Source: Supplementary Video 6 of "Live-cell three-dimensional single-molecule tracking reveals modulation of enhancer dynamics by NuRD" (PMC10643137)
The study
The authors track single molecules of the chromatin-remodelling complex NuRD in 3D in living mouse embryonic stem cells, and develop a way to sort the tracks by type of motion. CHD4 is the ATPase remodeler of NuRD.

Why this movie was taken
It is an example of raw data from one cell, cropped from a larger field, with localisations and tracks superimposed. CHD4 carries a HaloTag sparsely labelled with the dye JF549 (grey signal). The double-helix microscope records each molecule as two spots: their midpoint gives x and y, and the angle between them gives depth within a slice of about 4 µm. Long 500 ms exposures blur freely diffusing molecules, favouring chromatin-bound ones. Coloured lines are tracks, a different colour for each; yellow circles appear to mark current localisations (not explained in the text). No treatment is mentioned; presumably MBD3 is present. Single panel, 0.5 s per frame, clock 0.0 to 49.5 s. Scale bar 2 µm.

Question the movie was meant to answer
How do individual CHD4 molecules detected with long exposures behave over time in one cell?

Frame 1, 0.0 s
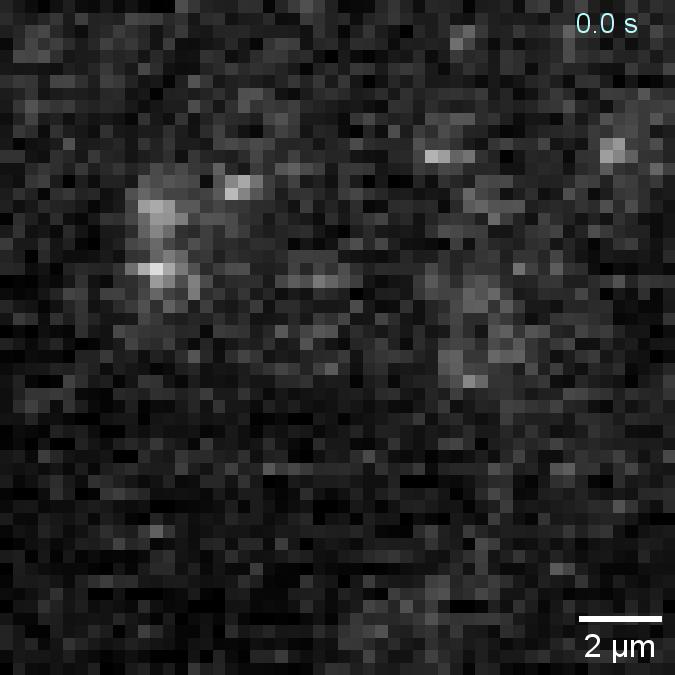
CHD4 is the ATPase motor of NuRD, a complex that joins this remodeler to histone deacetylases, with MBD3 linking the two halves. In mouse embryonic stem cells NuRD works at enhancers and promoters, where CHD4 uses ATP to slide nucleosomes and so changes transcription-factor access and tunes transcription. To reach those sites, CHD4 alternates between diffusing through the nucleoplasm and binding chromatin, which itself jiggles and drifts. A bound molecule therefore reports both how long CHD4 stays and how its piece of chromatin moves. Because a freely diffusing CHD4 crosses micrometres within a 500 ms exposure, its light smears into background, while a bound one stays compact enough to be seen.

At the start, only a few HaloTag-CHD4 candidates stand out from the diffuse haze, as expected with sparse labelling; most CHD4 in this cell is presumably undyed. The strongest signal is two neighbouring spots roughly 1.5 µm apart, possibly the paired image of a single slow, chromatin-bound molecule, although two molecules or background could look similar. No localisation is marked and no track drawn yet, so binding cannot be judged from this one exposure. The nuclear border is not resolved either. Persistence over coming frames will be the test, although dye bleaching or leaving the 4 µm slice can also end a track.

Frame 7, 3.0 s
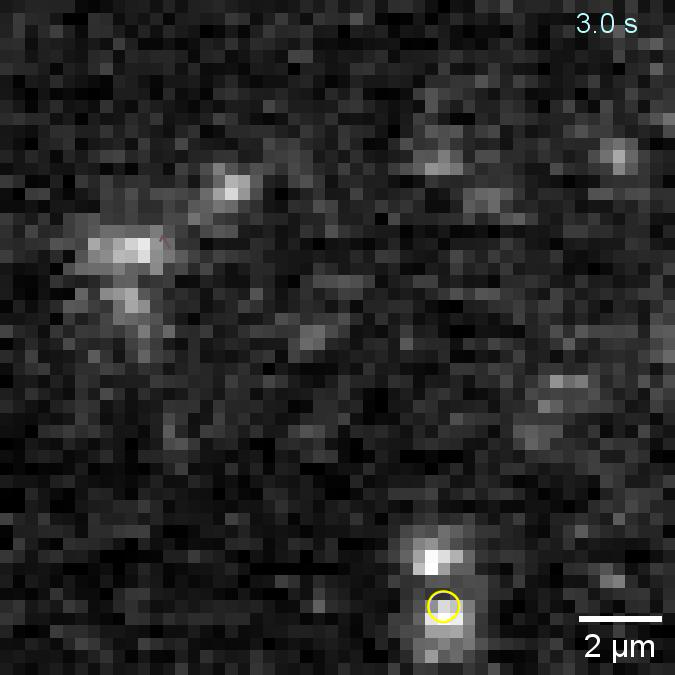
A CHD4 molecule probably stays chromatin-bound long enough here to give the first short track. The strong pair noted at the start is localised at 0.5, 1.0 and 1.5 s, shifting by only about 0.3 µm and then 0.1 µm. That fits a single molecule carried on jiggling chromatin, though dim-signal error contributes to these steps. The track's end is not clear evidence of unbinding: from 2.0 s light remains nearby, but its spots shift and reorient. CHD4 may have started moving faster, sideways or in depth, or another labelled molecule may overlap it.

A second molecule near the lower edge shows as a smear at 2.0 s, then as a compact bright pair at 2.5 s, and is localised at 3.0 s. It may have slowed on binding or simply entered the slice. A small spot beside the first molecule stays in place throughout but is never marked, so its identity is uncertain.

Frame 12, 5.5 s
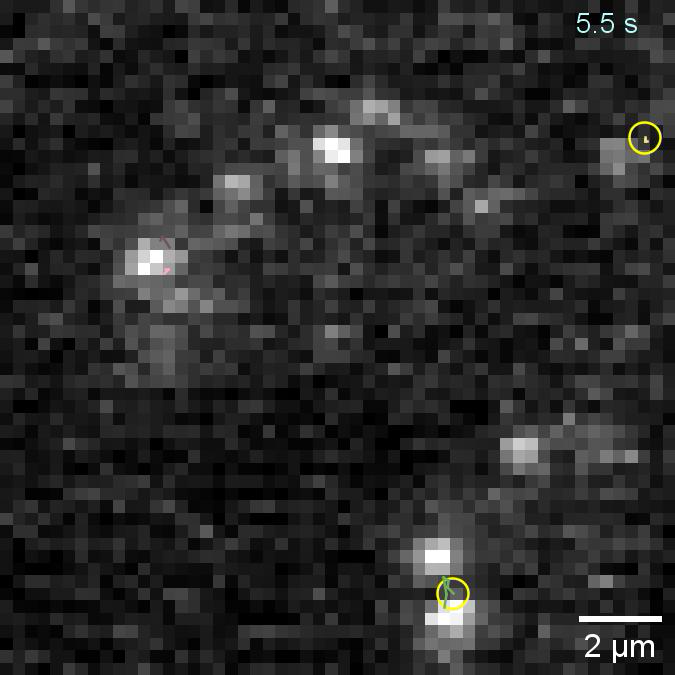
At least two CHD4 molecules are probably holding onto chromatin through this interval. The one near the lower edge, whose binding was uncertain at 3.0 s, now persists as a compact pair through six consecutive localisations. Its midpoint moves about 0.7 µm over the first second, then partly retraces in smaller steps. Confined chromatin motion could produce this, but the pair itself shifts less, so some of the excursion is probably fitting error. A second molecule at the right edge is localised from 4.0 s and moves only about 0.1 µm. Its pair has been visible at the same place since 0.0 s, so CHD4 was probably already sitting on a constrained chromatin segment before the track began.

CHD4 near the first track is localised again from 4.0 to 5.0 s, starting roughly 0.8 µm away. The underlying light blurs and regathers, so this could be the same molecule moving between slower episodes, or a different one. At 5.5 s another compact spot appears, perhaps CHD4 slowing or entering the slice; it is unmarked, so binding remains untested.

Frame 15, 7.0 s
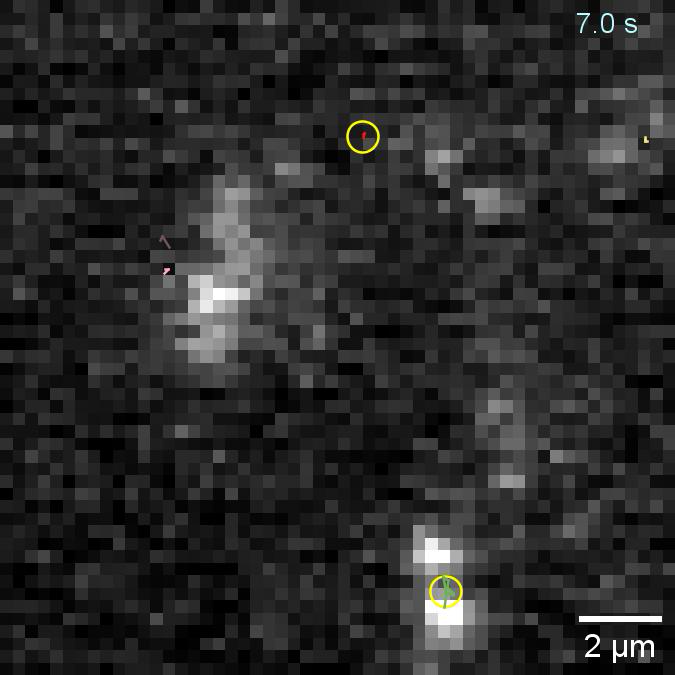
CHD4 molecules in this nucleus now show different staying times. The one near the lower edge has kept its hold for nine localisations in a row, the last few within about 0.2 µm, so a lasting attachment to confined chromatin is the best reading. The molecule that appeared at 5.5 s stayed bound more briefly: its pair, about 1.5 µm apart, barely moves, fades by 6.5 s and is gone by 7.0 s. Unbinding, bleaching or leaving the slice would all look alike. Its marker remains at 7.0 s without the pair, so markings probably trail the image by one exposure; the start and end times I gave earlier may be about 0.5 s late.

By contrast, CHD4 near the first track blurs and shifts roughly 1.5 µm without being localised, probably moving through nucleoplasm with at most fleeting contacts, though several molecules could overlap. The right-edge track has stopped, but light persists there, so release is not shown.

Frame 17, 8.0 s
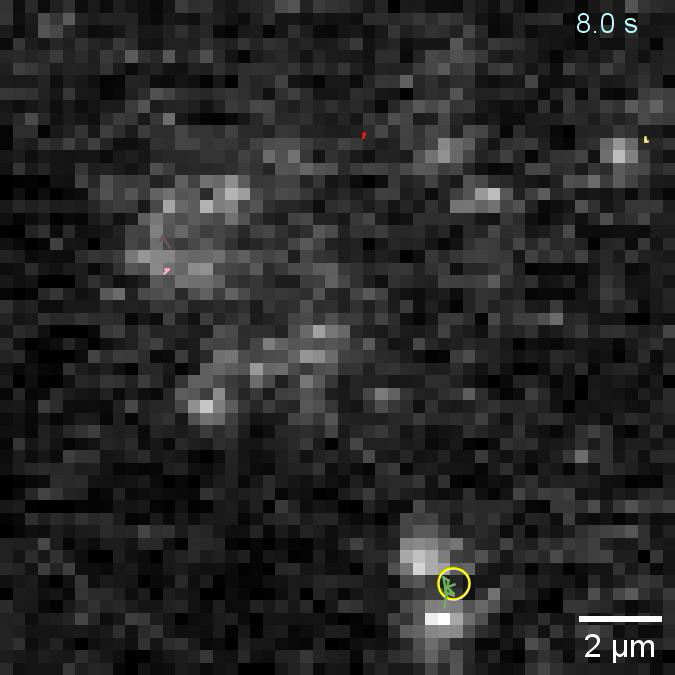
The long-lived CHD4 near the lower edge is still held, probably by chromatin. It has been localised in eleven exposures in a row, about 5 s, long for the few molecules tracked so far. Its two spots keep almost the same angle, so its depth changes little. At 8.0 s, though, they are dimmer and their midpoint has shifted about 0.5 µm sideways. A more mobile chromatin segment could cause that, and so could fitting noise; it is too early to call it release. The marker has instead followed the pair's earlier, opposite shift, which supports the one-exposure lag.

Near the first track, the elongated light breaks up by 7.5 s and by 8.0 s forms two faint clouds nearly 4 µm apart. This favours several CHD4 molecules diffusing, over the single one I suggested, though one fast molecule is not excluded. Toward the right edge, two faint spots about 1.5 µm apart stay nearly in place without being marked, perhaps a bound CHD4 too dim to localise.

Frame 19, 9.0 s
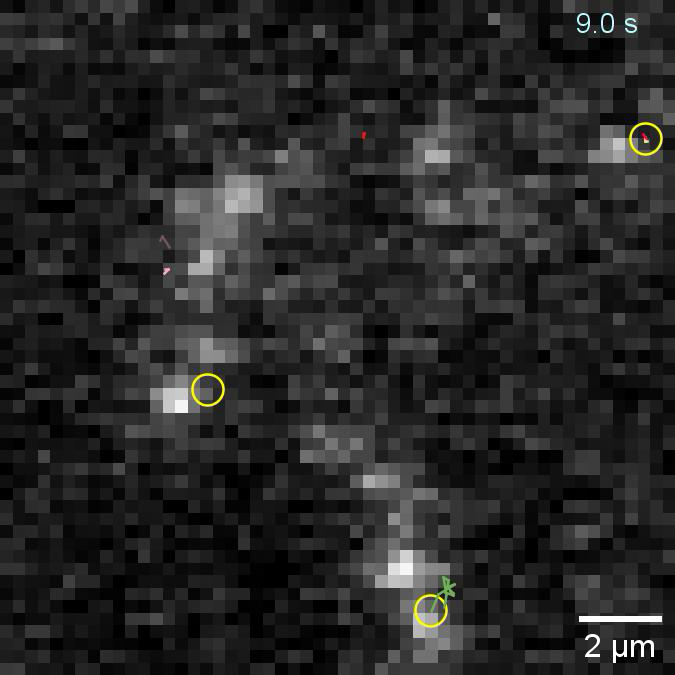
At least one CHD4 molecule probably stayed chromatin-bound while undetected. At the right edge, marking resumes at 8.5 and 9.0 s within about 0.2 µm of the track that had stopped. The same pair of spots has stayed there at steady brightness since 0.0 s, so the same molecule has likely held a constrained site for all 9 s, not only while it was marked. The track's end was probably a missed detection rather than release, though rebinding by another labelled molecule is possible.

The long-lived CHD4 near the lower edge, now localised 13 times in a row, leaves its earlier cluster in two steps of about 0.45 µm, in roughly the same direction. Because the pair itself shifts too, this is less likely to be fitting noise alone. Its chromatin may be drifting, or its hold loosening. Dim light streaking away from it at 9.0 s may be another CHD4 diffusing past.

Below the first track, one diffuse cloud condenses by 8.5 s into a pair and is localised, consistent with CHD4 slowing onto chromatin.

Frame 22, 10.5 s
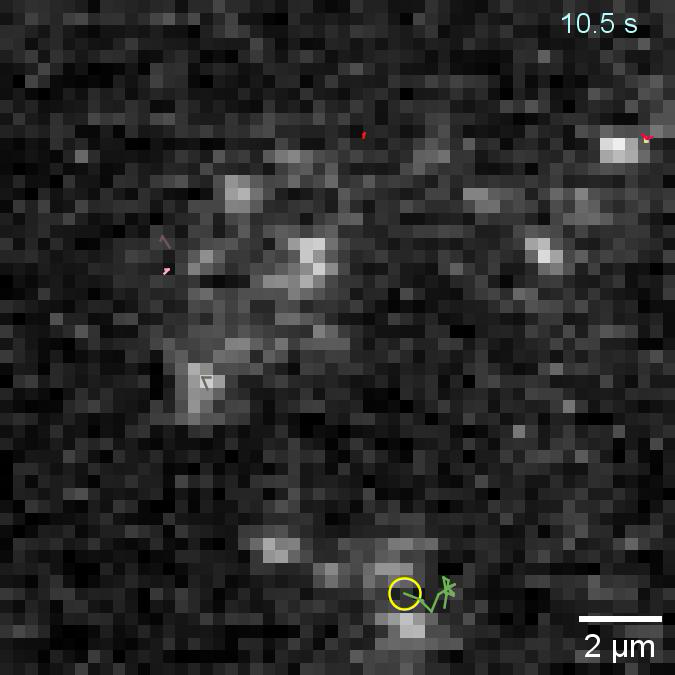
A new CHD4 molecule is caught inward from the right edge: nothing stands out at its site at 10.0 s, and at 10.5 s a compact pair is there. It has probably slowed onto chromatin or entered the slice; one exposure does not test attachment. A second CHD4 may be slowing beside the long-lived molecule. Its dim light moves about 1.6 µm per exposure until 10.0 s, then shifts only about 0.3 µm by 10.5 s as two spots of normal pair spacing, still unmarked.

The long-lived CHD4, now localised 16 times in a row over 7.5 s, keeps travelling and ends about 1 µm from its earlier cluster. Its pair is bright and shifts as a unit, so this is real motion. The right-edge molecule stays put, arguing against whole-cell drift. A locally mobile chromatin segment is possible, as are brief release and rebinding nearby.

At the right edge, marking stops after 9.5 s although the compact light strengthens, again suggesting missed detection while CHD4 stays held. Below the first track, CHD4 gives three localisations; its pair persists until 10.0 s, then merges into a blur, perhaps by moving or turning over in depth.

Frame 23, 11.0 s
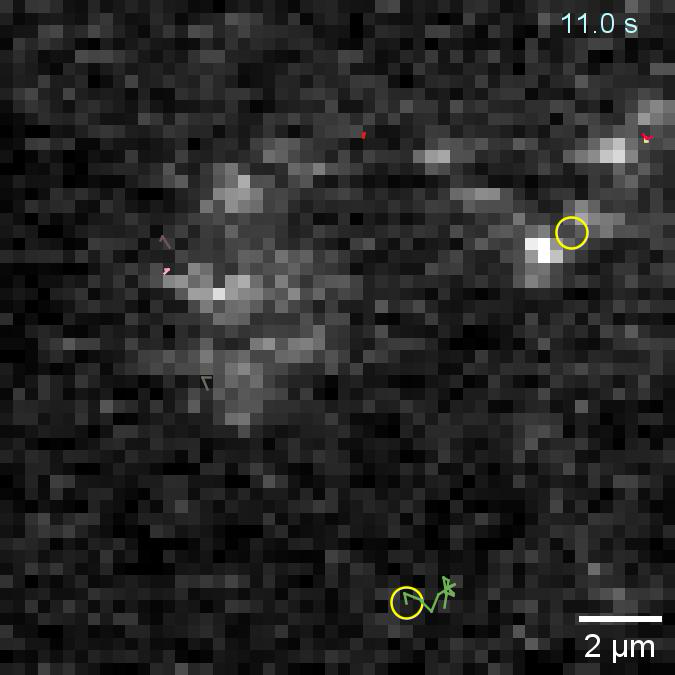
The long-lived CHD4 near the lower edge is lost from view after about 8 s: its bright pair at 10.5 s has vanished by 11.0 s. The seventeenth marker sits almost exactly where that pair was, fitting the one-exposure lag, so it does not show continued binding. Release into fast diffusion, dye bleaching or escape from the slice are all possible, and the preceding 1 µm excursion does not settle which. The neighbouring CHD4 that seemed to slow disappears too, so my reading of it binding was at most a very brief contact. The two losses may be coincidental; signals that persist near the right edge argue against a general focus change.

A CHD4 inward from the right-edge molecule gains its first localisation as its nearly stationary pair brightens, consistent with chromatin binding. The right-edge molecule's light also persists, unmarked. Around the first track, broad light shifts and regathers over roughly 1 µm, suggesting CHD4 still moving there.

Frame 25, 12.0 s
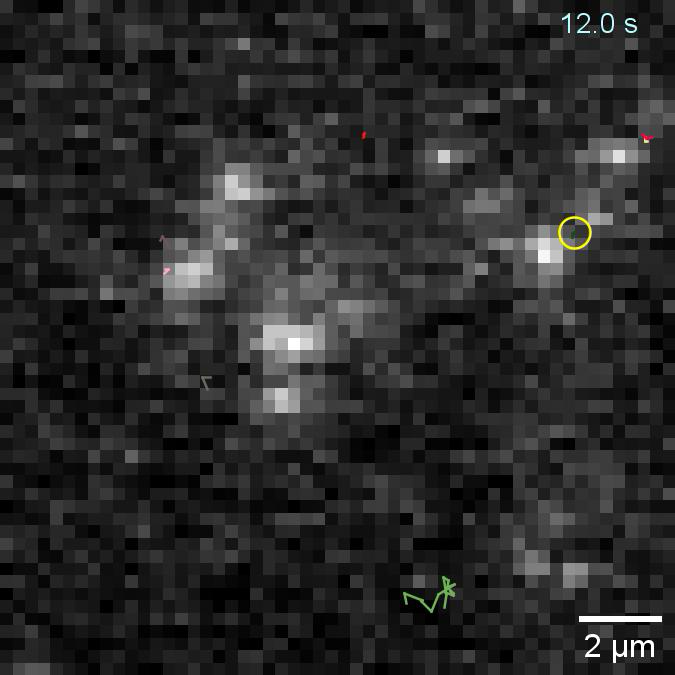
A CHD4 molecule probably slows onto chromatin below the first track. Its broad light resolves by 11.5 s into two clouds and by 12.0 s into two compact spots about 1.4 µm apart, a normal pair spacing. Their midpoint shifts only about 0.3 µm per exposure while the pair turns upright, so CHD4 may still be changing depth as it settles. It is unmarked, so lasting attachment is untested. Nearer the first track, two patches about 2.5 µm apart are too widely spaced for one molecule, supporting several CHD4 there.

The CHD4 inward from the right edge now has three localisations within about 0.1 µm, strengthening the case for a constrained chromatin site. A dimmer neighbouring pair also nearly holds its place unmarked, perhaps another bound CHD4 below the detection limit. The long-lived molecule does not reappear, so its loss was not a brief missed detection, though its cause remains open.

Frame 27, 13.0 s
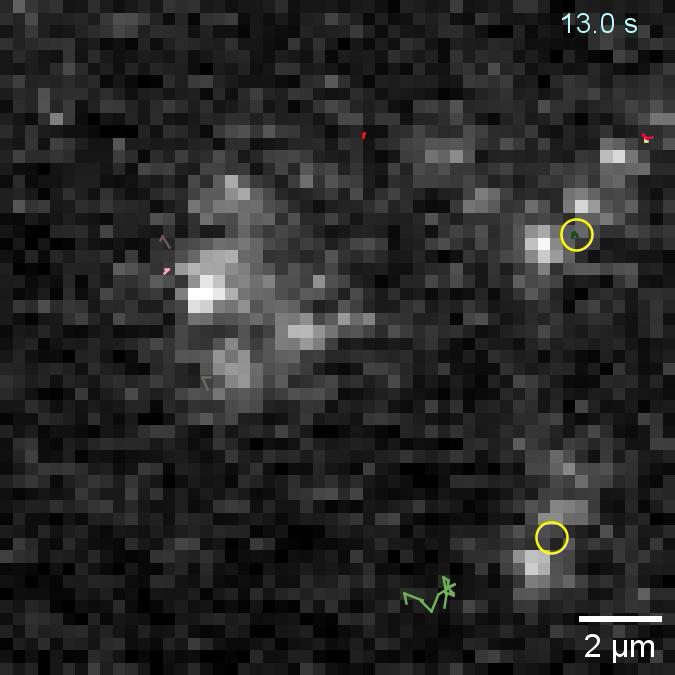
A CHD4 molecule in the lower right probably slows onto chromatin here. At 12.0 s it shows only dim, nearly side-by-side spots; by 12.5 s these have become a brighter, upright pair about 0.8 µm away, suggesting movement sideways and in depth. The pair then shifts only about 0.2 µm by 13.0 s and gains its first localisation. Two quiet exposures fit capture, but do not yet show lasting binding.

By contrast, the CHD4 below the first track did not settle as I suggested. Its pair tilts away from upright, spreads and dims, without ever being localised, so it was probably moving through depth with at most a brief contact. Nearby, a compact spot steps about 0.5 µm, then holds and brightens, but has no clear partner in the crowded light.

The CHD4 inward from the right edge now has five localisations within about 0.1 µm, so a stable hold on constrained chromatin is the best reading. Light also persists at the right-edge site, about 9 s after its first localisation.

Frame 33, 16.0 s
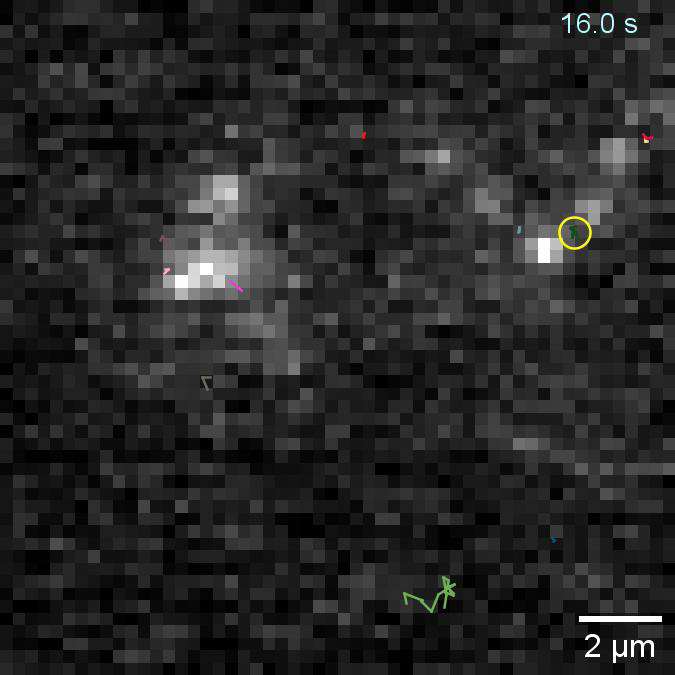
At least one CHD4 molecule is probably being held firmly on chromatin: the one inward from the right edge has now been localised in eleven exposures in a row, about 5 s, within roughly 0.2 µm. It stays far more confined than the earlier long-lived molecule, which wandered about 1 µm, so its chromatin segment may be less mobile. Two quieter holds flank it. The right-edge pair and the dim pair further inward have both kept their place, spacing and brightness since 0.0 s, so each is probably one CHD4 held for the whole 16 s, the dim one without ever being marked.

Between 13.5 and 14.5 s a site about 1.3 µm inward from the stable molecule is localised three times. It lies midway between that molecule's bright spot and the nearer spot of the dim pair, so it is most likely a mismatched pairing, not another bound CHD4.

The lower-right CHD4 was held only briefly. It gains three localisations, but its pair is dim by 13.5 s and gone by 14.0 s; release, bleaching or depth escape remain possible.

Near the first track, a compact spot brightens, holds for about 1.5 s and vanishes by 15.0 s, consistent with brief binding. Three localisations beside it are hard to assign to one molecule in this overlapping light.

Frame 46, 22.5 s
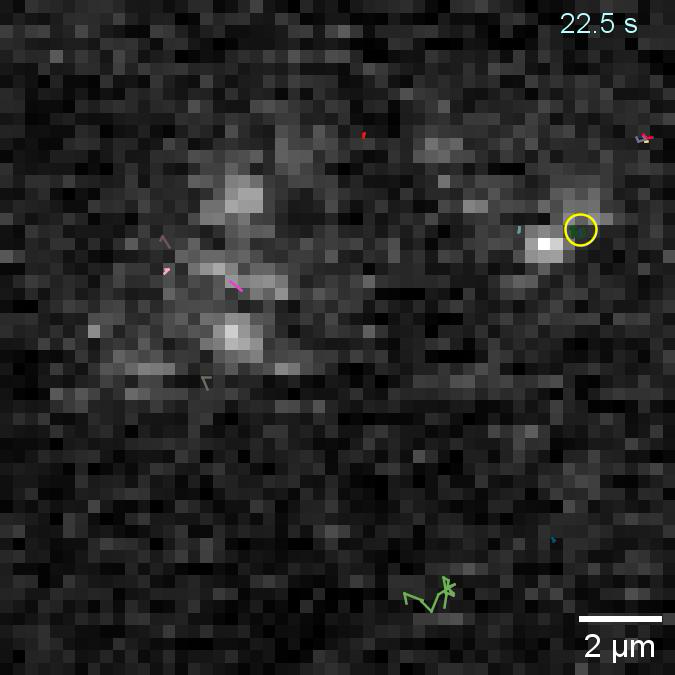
Two CHD4 molecules on the right side of the nucleus show what a long hold on chromatin looks like. The one inward from the right edge stays within about 0.3 µm some 11.5 s after its first localisation. Its marker is missing from 20.0 to 21.0 s although its pair persists, so CHD4 was probably held throughout and only its detection failed. Rapid replacement by another labelled CHD4 is less likely but not excluded.

The right-edge molecule is localised again from 17.0 to 18.5 s, within about 0.2 µm of its earlier tracks. Its two spots keep a steady brightness until 20.5 s and then vanish together within one exposure. A joint, single-step loss is what one dye molecule would give, so one CHD4 was probably seen there for over 20 s, much longer than its broken tracks suggest. Bleaching or release into fast diffusion fits the abruptness best. The dim unmarked pair further inward remains unchanged.

Near the first track, CHD4 signals keep blurring and regrouping, including a compact spot present only around 19 s, consistent with brief contacts. Yet the uppermost spot stays within about 0.4 µm throughout, with faint light at pair spacing on its far side, so it is probably the brighter half of a bound CHD4 left unmarked in overlapping light.

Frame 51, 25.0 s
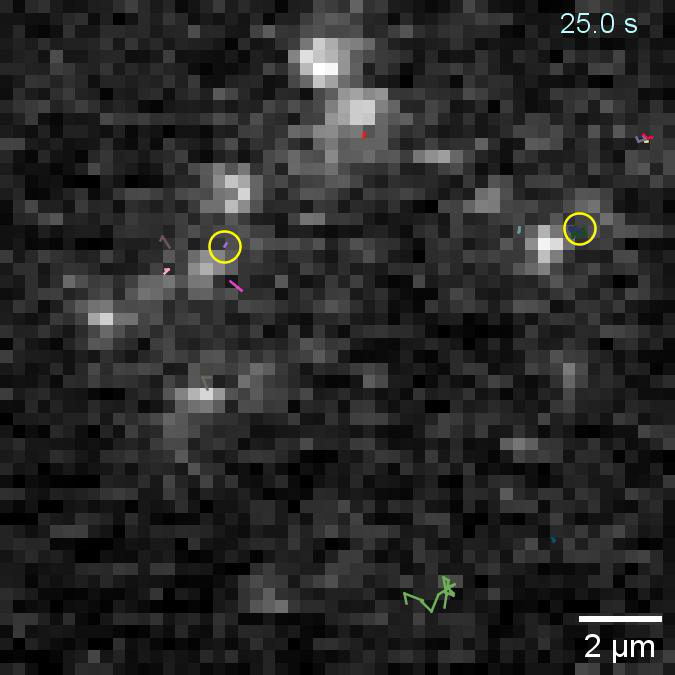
A labelled CHD4 probably slows onto chromatin in the upper part of the field. Absent at 24.0 s, it appears at 24.5 s as a dim pair, then brightens at 25.0 s with normal spacing and a shift of only about 0.2 µm. It is unmarked, as the one-exposure lag predicts, and it could instead have just entered the slice, so lasting attachment is untested.

Near the first track, the uppermost spot is localised twice by being paired with a spot below it, but the two are about 1.9 µm apart, wider than one molecule gives. This is probably a false match between two molecules. The better partner for the uppermost spot is the faint light on its other side, at normal spacing, which has recurred at the same angle since the start; together they fit one CHD4 held for 25 s. The spot used as the false partner also keeps its place through these exposures, so a second slow CHD4 may sit there, while light lower down dims and regathers, consistent with a more mobile one.

The stable CHD4 inward from the right edge remains within about 0.3 µm, now 14 s after its first localisation, so its hold on constrained chromatin continues.

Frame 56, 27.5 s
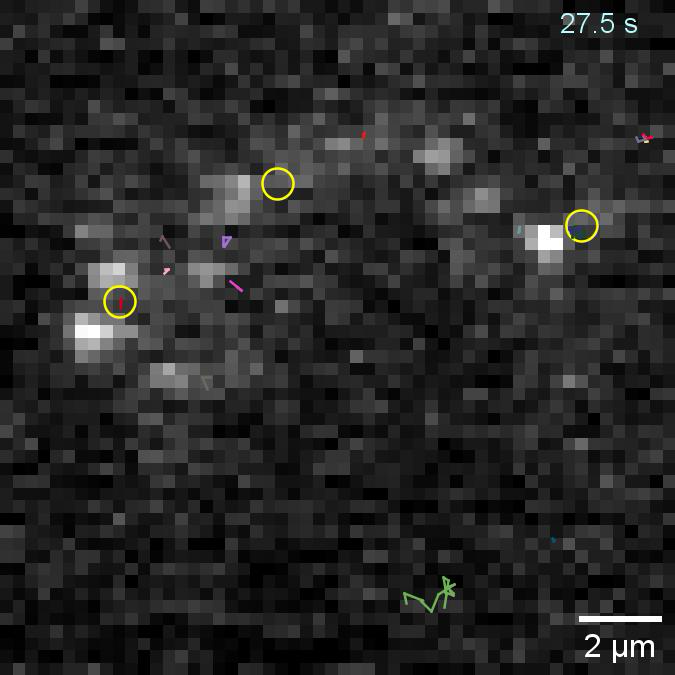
A CHD4 molecule at the left of the field probably settles onto chromatin here. From 25.0 to 26.5 s its pair, about 1.4 µm apart, sharpens and turns steadily toward upright, so CHD4 seems to be changing depth. Its midpoint stays within about 0.25 µm through four localisations, and the angle then holds from 26.5 s, as expected if its movement is becoming restricted in all three dimensions. Chromatin itself shifting in depth could also explain the turn.

The upper CHD4 did not settle as I suggested. It shifts by up to about 0.5 µm per exposure and dims without a localisation, spreads into a cloud at 27.0 s and is gone by 27.5 s. The spreading favours renewed diffusion or depth escape over bleaching alone.

Near the first track, the false match keeps giving localisations until 27.0 s. At 27.5 s the uppermost spot is instead localised with its own faint partner, at normal spacing, supporting one held CHD4 there. The stable CHD4 inward from the right edge remains held after about 16.5 s.

